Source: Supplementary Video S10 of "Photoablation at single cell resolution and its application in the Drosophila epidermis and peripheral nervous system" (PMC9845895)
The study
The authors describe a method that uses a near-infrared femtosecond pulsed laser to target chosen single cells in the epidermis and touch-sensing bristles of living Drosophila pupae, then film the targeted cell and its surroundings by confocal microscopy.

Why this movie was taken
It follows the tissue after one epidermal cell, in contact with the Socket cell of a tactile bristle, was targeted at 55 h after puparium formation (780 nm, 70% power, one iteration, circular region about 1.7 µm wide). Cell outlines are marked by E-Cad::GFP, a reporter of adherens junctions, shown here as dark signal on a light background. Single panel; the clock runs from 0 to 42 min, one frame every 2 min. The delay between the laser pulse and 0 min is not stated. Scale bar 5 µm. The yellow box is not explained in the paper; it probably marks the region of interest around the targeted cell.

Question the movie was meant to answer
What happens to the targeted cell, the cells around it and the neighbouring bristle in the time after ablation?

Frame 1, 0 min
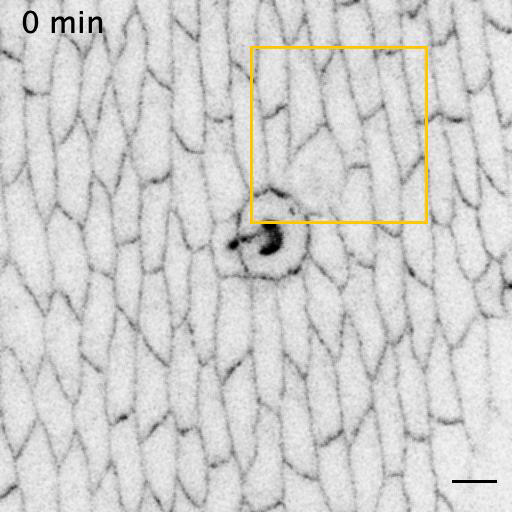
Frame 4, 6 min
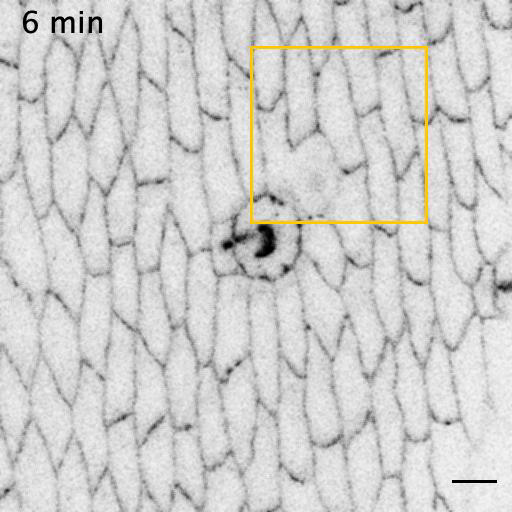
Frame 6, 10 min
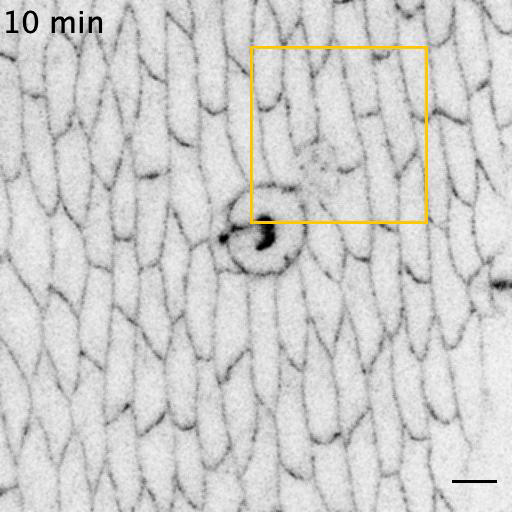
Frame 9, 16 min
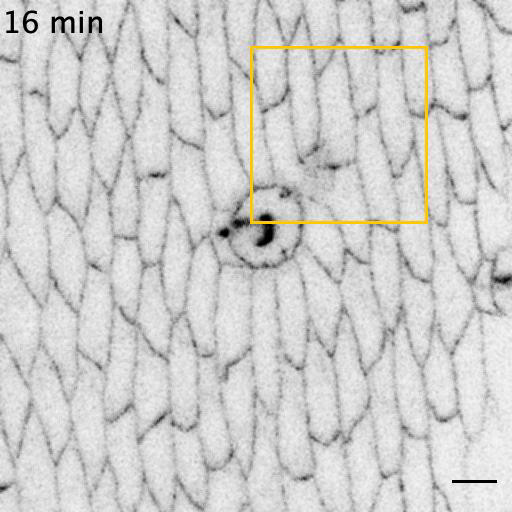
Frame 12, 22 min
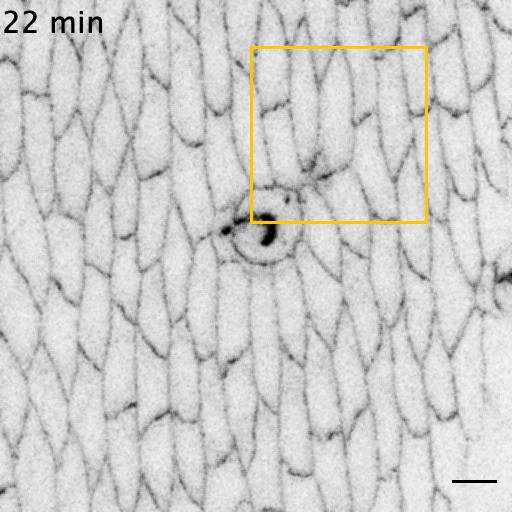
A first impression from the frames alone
The Socket cell and nearby sheet widen and recover repeatedly, roughly every 6-10 min. Seen: the Socket outline is wide at about 2, 10-12, 18, 26, 32 and 38 min and smaller in between. Nearby junctions shift outward and back with it, and the shift fades with distance. The first swing precedes closure and the last ones follow it, so filling of the gap does not explain them. Inference: this could be a contractile or hydrostatic pulse of the bristle organ, a whole-pupa pressure or muscle event that lifts the sheet, or focus movement across a tapered bristle. With one frame every 2 min, a much faster rhythm could be aliased into this apparent period.

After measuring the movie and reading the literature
A fly bristle's base repeatedly swells and recovers
In one fly pupa filmed after a neighbouring skin cell was killed by laser, the round base of one touch bristle widened by roughly a fifth to a third in area and shrank back six times in 42 minutes, pushing mainly its nearest neighbours outward, for a reason this film cannot settle.

Two tests that the mechanism needs could not be run: no untouched bristle was filmed over minutes, and height and force reporters were not imaged. What follows concerns one bristle in one pupa.

The Socket cell wraps the base of the hair shaft, and its junction appears as a dark ring. Traced in all 22 frames, the ring has a mean resting radius of about 4.4 µm and opens to about 5.0 µm in six events, at 2, 10-12, 18, 26, 32 and 38 min. Area rises 18-37% above interpolated rest, against scatter near 6%, and width and height both grow in 6 of 6 events. The observation is confirmed.

The opening is mainly local. Optical flow, independent of the tracing, shows junctions moving outward with the ring, at half the amplitude in the next band and a fifth at about 8.5 µm from the centre, with a weak correlated tail to about 20 µm. None of 25 other centres shows a comparable slope, though 5 of 25 correlate weakly in one direction or the other. Drift does not track it. The Shaft's junction crescent lengthens in step by about half the fraction, and the ring line stays equally sharp. Rescaling is therefore very unlikely and simple defocus disfavoured, helped by the use of maximum projections. Tilt cannot be excluded.

Timing is weaker. Regularity of the 9, 7, 8, 6 and 6 min intervals beats chance at middle thresholds (p below 0.01) but not at the strictest (p = 0.118), and the spectral test is negative (p = 0.76). Repetition is seen; a rhythm is not shown and could be aliased.

The cause is open. I favour a change arising at the bristle, at about even odds. The chief rival is a body movement or pressure pulse acting on a soft bristle. Abdominal muscles twitch at about this age (PMC5399620), and the half-visible second bristle leans in phase without reaching significance (r = 0.40, p = 0.067 vertically; r = -0.26, p = 0.27 horizontally). Its traced walls show little. That test neither supports nor refutes a local origin.

Events occur before and after closure, so gap filling does not drive them; whether ablation induces them is untested.

The paper does not mention the swelling, though Figure 7B includes a wide frame. The nearest paper opened, PMC12365688, describes irregular, mostly small apical-area oscillations in pupal leg epithelium. What remains new is repeated large widening of a Socket ring, in one bristle. Filming several untouched bristles every few seconds in 3D would decide.

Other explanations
1. Outside body event (muscle twitch, haemolymph pressure) acting on a soft bristle, about 33%. For: abdominal muscles twitch spontaneously, up to 8.6 times per 20 min at 52 h APF (PMC5399620), which 2-min sampling would alias; in the cut-off second bristle both flow measures lean in the in-phase direction (horizontal r = -0.26, p = 0.27, where negative means outward; vertical r = 0.40, p = 0.067). Against: peak-picked walls there show little (inner wall -0.02, gap 0.22 after high-pass; 0.17 and 0.27 stepwise); drift is unlinked; expansion is isotropic and 0 of 25 other centres shares it. Not excluded.
2. Focus, stack range or tilt of a tapered bristle, about 14%. For: only 2D images, stack depth not given, and the steep fall with distance could include tilt. Against: Methods describe maximum projections, ring width is constant, field sharpness does not follow radius (-0.05), and neighbouring junctions move sideways.
3. Drift, scan distortion or rescaling, about 2%. Against: the distant field is stable relative to the ring and there are no duplicate frames.
4. Gap filling, about 1%. Against: the 2 min event precedes closure and those at 26, 32 and 38 min follow it.

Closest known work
Nearest opened: PMC12365688, irregular apical-area oscillations in E-Cad::GFP pupal leg epithelium near sex-comb bristles, about 75% of changes below 15% and large ones (>30%) rare. Same: reversible apical-area change of an epithelial cell in the pupa. Left as new: repeated 18-37% widening of a Socket ring. PMC10104782 (opened by keyword): same group, abdominal bristles and the F-Cell; passages returned mention no Socket pulsing. PMC7004564 (opened by keyword): Socket and Shaft arrangement in wing bristles; passages returned mention no pulsing. PMC5399620 (opened by keyword): spontaneous abdominal muscle twitches, a possible cause. PMC4656187 (abstract only): amnioserosa area fluctuations with 1.5-6 min myosin pulses. PMC9807460 (abstract only): same leg system as PMC12365688.

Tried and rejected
First tracing drifted off late in the movie, replaced by a check. Crescent position and dot distance in a check are unreliable where segmentation merged crescent and tail; a check uses a separate crescent measure. Integrated ring intensity is not decisive (total 0.34, line density -0.32). The a check wall control on the main bristle reuses the ring fit and is not independent; the a check flow control (-0.87) is. Spectral test for a period failed, and regularity weakens at extreme thresholds. I withdraw the earlier statement that the second bristle shows no in-phase change: its flow leans in phase without reaching significance. Videos 2, 4, 6 and 8 lack junction rings. Searches on insect pulsations, haemolymph, bristle volume cycles and post-ablation pulses gave no Socket pulsing.

